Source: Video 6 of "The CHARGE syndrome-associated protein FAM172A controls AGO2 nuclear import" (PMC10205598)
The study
The authors ask how AGO2, a small RNA-binding protein without its own nuclear localization signal, is distributed between cytoplasm and nucleus in mammalian cells, and whether its partner FAM172A, a protein linked to CHARGE syndrome, matters for this.

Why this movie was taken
It tests a phosphomimetic FAM172A, in which serines/threonine of a candidate CK2 kinase motif are replaced by aspartates. Living mouse N2a neuroblastoma cells were transfected with AGO2 and this FAM172A, each fused to one non-fluorescent half of Venus. Signal (shown green) appears only where the halves come together, so it reports the AGO2–FAM172A complex (BiFC). Cells received leptomycin B, which blocks CRM1-dependent nuclear export. Single panel, confocal; no separate nuclear marker is apparent. The methods give 5 h of imaging, one image every 20 min; no clock or scale bar is seen in the frames shown, and the file's frame count does not match this exactly.

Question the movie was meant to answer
Where in the cell is the complex signal when FAM172A is phosphomimetic, and does its distribution change over time under leptomycin B?

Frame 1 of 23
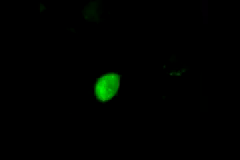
In these N2a cells, AGO2 and phosphomimetic FAM172A are pairing up, and each pairing rebuilds a Venus molecule, so one strongly expressing cell glows while a neighbour is faint and another shows only a few dim puncta, as expected if transfected cells took up different plasmid doses. AGO2 loads small RNAs and silences matching mRNAs in the cytoplasm, but it also works in the nucleus. Lacking its own nuclear localization signal, it probably depends on partners to enter; FAM172A is the candidate here. Aspartates in the CK2 motif mimic the negative charge of phosphate; in another CK2 target, a viral matrix protein, one such substitution raised nuclear accumulation, although blocking CK2 did too (PMC9317576). Leptomycin B blocks CRM1, so any complex that enters and normally leaves by that route should build up in the nucleus.

At the start, the complex is spread through the bright cell body, about 1.3 times stronger along one side than over the broad region opposite. No sharply bounded dark oval interrupts it. In the companion movies with unmodified or phosphodead FAM172A, the nucleus begins as just such a dark oval ringed by cytoplasm, so here complex has probably already entered the nucleus. The strong side may be that nucleus; without a nuclear marker, uneven cell thickness is an alternative. Reassembly of split GFP-family proteins is essentially irreversible (PMC6597557), so the signal also includes complexes formed before filming. The test is whether the two regions diverge or even out.

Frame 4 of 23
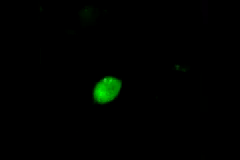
The phosphomimetic complex has not visibly redistributed in the bright cell. The strong side and the weaker side have each dimmed slightly, and the contrast between them is unchanged at about 1.3-fold, so any net import is too small to see. The first three frames are identical, so this is a single acquisition step, nominally 20 min, early for an export block to show. The cell has also changed shape a little and may have shifted in the focal plane.

A few bright puncta now sit near one edge of the cell, away from the strongest signal. AGO2 can concentrate in P-bodies or on endosomal membranes, so these could be such sites; autofluorescent vesicles such as lysosomes are also possible. Two look paler than the surrounding Venus, but video colour compression pales any small bright spot, so hue cannot separate these. In the cell that shows only puncta, they have regrouped into a smaller cluster, consistent with vesicle or cell movement.

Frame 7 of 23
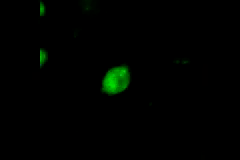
The phosphomimetic complex becomes slightly more uneven in the bright cell: the strong side now forms a more distinct, rounded mass, and the opposite side has dimmed to leave a darker pocket, so the contrast has risen from about 1.3- to 1.4-fold. The mass itself is no brighter, so the change comes mainly from faster loss of signal on the weak side. The puncta, still clustered, have moved inward and now lie over that side. If they are P-bodies, endosomes or lysosomes, all cytoplasmic, the weak side is probably cytoplasm and the strong mass the nucleus, as expected if the negative charge favours import. Puncta can also lie above or below a nucleus, however, and the dark pocket has no sharp oval border of its own; it could be a vacuole or thin cytoplasm.

The bright cell has also moved and changed shape, so a new optical section may contribute to the contrast. Two other expressing cells have entered at the field edge. Objects shift in different directions, which suggests cell motility beyond any stage drift.

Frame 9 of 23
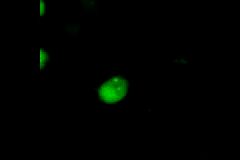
The phosphomimetic complex still sits mainly in one large, rounded mass, now broader and more even, while the opposite side stays weaker. The mass is wider without a clearly higher peak, and its contrast with the weak side is almost unchanged, so this is not good evidence of further nuclear accumulation under leptomycin B. The cell has moved and rounded up slightly, and the mass and weak zone have both shifted around its centre, so turning or a new optical section could explain the change.

The puncta have separated: one lies near the cell margin and a fainter one beside the mass. Their relative movement suggests that they are mobile bodies, such as vesicles or P-bodies, rather than fixed structures within a nucleus. Both remain outside the strongest signal, which modestly favours that mass being the nucleus, although a thick perinuclear cytoplasm would look similar. Whether they carry Venus or are autofluorescent cannot be told here.

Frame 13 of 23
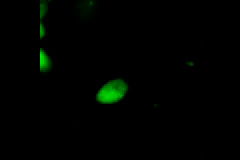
The phosphomimetic complex becomes more polarised in the bright cell: the mass at one end is slightly stronger and the opposite side has dimmed by about a tenth, so the contrast climbs to about 1.7-fold. If the mass is the nucleus, this is the direction expected when import continues while leptomycin B blocks CRM1 export. The change comes mostly at the end of the interval, however, as the cell narrows into an oval, so compaction or a new optical section could also produce it. The mass reaches the cell margin with no clear dim cytoplasmic rim around it, which leaves its nuclear identity uncertain.

A cell at the field edge also brightens as more of it enters view, so continued Venus reassembly or a focus shift may affect brightness across the field; a third expressing cell appears beside it. The two bright puncta have left their earlier positions; only small spots remain, some along the mass's border, again consistent with mobile vesicles or P-bodies. A short process briefly extended from the cell and is no longer visible, so the cell is still remodelling its edge.

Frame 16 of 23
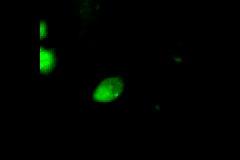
The bright cell continues to polarise its phosphomimetic complex. The mass keeps its place and its brightness at one end, while the weak zone dims by another tenth, so the contrast rises from about 1.7- to 1.8-fold. The cell kept its oval shape and orientation, so compaction or turning explains this less well than it did at frame 13. If the mass is the nucleus, cytoplasmic complex is being lost while nuclear complex is held, which fits import with export blocked; bleaching and turnover confined to the cytoplasm, with nuclear complex merely retained, would look the same. The clearer border between mass and weak zone suggests a real compartment.

A punctum reappears by the next frame at the margin of the weak zone and stays there, perhaps a vesicle or P-body returning to focus. It lies at the edge of the mass rather than in it, weakly favouring a nuclear mass.

The larger edge cell brightens abruptly in the last step as it rounds and enters further, more like a shape or focus change than gradual Venus reassembly. Its dimmer rim could be cytoplasm around a nucleus, or simply thinner cell edge.

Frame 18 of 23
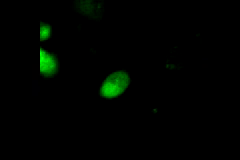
The bright cell still keeps most of its phosphomimetic complex at one end, with no further gain in contrast in this step, which remains about 1.8-fold. The strong mass is slightly smaller but not brighter, while the weaker zone now takes up more of the oval and holds a fairly even signal. As the cell has also moved, a new optical section probably explains this better than export or loss of complex.

The mass's border toward the weak zone is now irregular, with a tongue of signal reaching a faint punctum. A nucleus usually has a smooth outline, so this gives some pause, but the punctum may lie over the border. The alternative, a large weak nucleus beside thick cytoplasm, fits less well: the weak zone runs to the cell margin without a brighter rim, whereas the excluded nuclei in the companion movies are dark ovals enclosed by cytoplasm.

The marginal punctum is gone, and the faint one near the border could be the same mobile body or another. The larger edge cell has lost some of its sudden brightness while more of it is in view, supporting a shape or focus change over Venus reassembly. The faint neighbour shows a larger, brighter area, as it spreads or comes into focus.

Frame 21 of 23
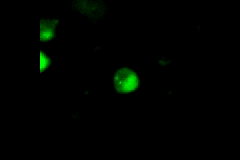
The bright cell first concentrates its phosphomimetic complex further and then rounds up. By frame 19 it is still an elongated oval, yet the weak zone has dimmed and the mass stands out as a compact, rounded body about twice as bright as its surroundings. Because this gain came before the rounding, the shape change cannot account for all of it; continued nuclear retention under leptomycin B fits if the mass is the nucleus, as does selective loss of cytoplasmic complex. In the next step the cell becomes nearly circular, and the mass brightens slightly and swings about a quarter turn around the cell centre. Whole-cell or nuclear turning probably carried it there, since polarity is kept; compaction or a new focal plane may explain the extra brightness.

The tongue I noted at frame 18 was transient and probably partly a punctum at the border, so it was weak evidence against a nucleus. Two mobile puncta now lie in the weak zone, again favouring cytoplasm there, and a thin dimmer rim borders parts of the mass. However, the mass curves slightly around a dark pocket, so its identity is not settled.

The smaller edge cell spreads a dim, angular lobe beside its compact bright mass. The lobe is probably cytoplasm, which modestly supports nuclear enrichment, though a thin lobe would also look dim. The larger edge cell has mostly moved out of view.

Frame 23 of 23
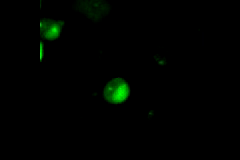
The bright cell ends with its phosphomimetic complex still concentrated in one off-centre mass, which is no brighter than before, at about 2.3 times the weak zone. The mass is now a more compact oval with a straighter inner border, and a dimmer rim separates it from much of the cell margin. It no longer curves around a dark pocket, which weakens the perinuclear-cytoplasm reading. One punctum remains in the weak zone, so the mass is probably the nucleus, though not proven without a marker.

The smaller edge cell, now more fully in view, supports this: a compact bright mass sits within dimmer, angular cytoplasm.

Across the movie, the complex was uneven from the start and its contrast rose progressively, from about 1.3- to 2.3-fold. The mass kept roughly its starting brightness while the weak zone lost nearly half of its signal. If the mass is nuclear, complex had already entered before filming, and the balance kept shifting toward the nucleus under leptomycin B. In the companion movies, unmodified FAM172A starts with a dark nucleus that fills in, and phosphodead FAM172A leaves it dark throughout, so the aspartates probably favour import, although one cell cannot prove it.

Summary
AGO2 loads small RNAs and works in both cytoplasm and nucleus. Without its own nuclear localization signal, it probably enters with partners. Here each AGO2–phosphomimetic FAM172A pair rebuilds Venus, while leptomycin B blocks CRM1 export. Many frames repeat: the 23 hold 13 distinct images, so at one image per 20 min the movie spans about 4 h.

In the bright N2a cell, the complex was already uneven at frame 1, about 1.3 times stronger on one side, with no dark nucleus. A rounded mass became distinct by frame 7 (about 1 h), and the contrast reached about 1.7-fold at frame 13 (about 2 h), 1.8-fold at frame 18 (about 3 h) and 2.3-fold at frame 23 (about 4 h). The mass ended about as bright as it began; the weak zone lost nearly half of its signal. Between frames 19 and 21 the cell rounded up and the mass swung about a quarter turn, probably through turning. Mobile puncta mostly stayed outside the mass, which is probably the nucleus.

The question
The movie answers this partly. The complex is present throughout the bright cell but concentrated in one off-centre mass, probably nuclear, with weaker signal in probable cytoplasm. Frames 19 and 23 show this best, and the smaller edge cell at frame 23 supports it, with a compact bright mass inside dimmer, angular cytoplasm. Without a nuclear marker, thick perinuclear cytoplasm is not excluded.

The distribution does change over time: contrast rises through most of the movie, including steps in which the cell keeps its shape (frames 14 to 16 and 18 to 19). That fits continued nuclear retention under leptomycin B. Because the weak zone fades rather than the mass growing, selective loss of cytoplasmic complex, bleaching or a drifting optical section could contribute, and no movie without the drug shows its effect on this complex. In the companion movies under leptomycin B, unmodified FAM172A begins with a dark nucleus that fills in, while phosphodead FAM172A or a CK2 inhibitor leaves the nucleus dark. Set against these, the pattern here suggests that the negative charge favours nuclear entry, but it rests on very few cells.

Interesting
1. The mass swings about a quarter turn between frames 19 and 21 as the cell rounds up. The cell or its nucleus may have turned, or the cell may be losing adhesion under leptomycin B, or preparing to divide. I am fairly sure of the reorientation, but unsure of its cause. Z-stacks with a histone marker and a viability dye would separate these.

2. Puncta move within the weak zone (frames 7 and 21). They could be P-bodies or endosomes holding the complex, or autofluorescent lysosomes. Their paler hue is no guide, since video colour compression pales any small bright spot; my confidence is low. Untransfected cells, spectral imaging, and DCP1A or LAMP1 markers would test this.

3. The dim cell at the field margin is more conspicuous by frames 18 and 23, with no compact mass. Most of the gain is a larger visible area, with only a small rise in brightness, so spreading or focus is the likelier cause; complex may still be assembling, or nuclear enrichment may depend on expression level. Confidence is low. Plasmid titration with a co-expressed reference fluorophore and nuclear marker, imaged over many cells, would test both.

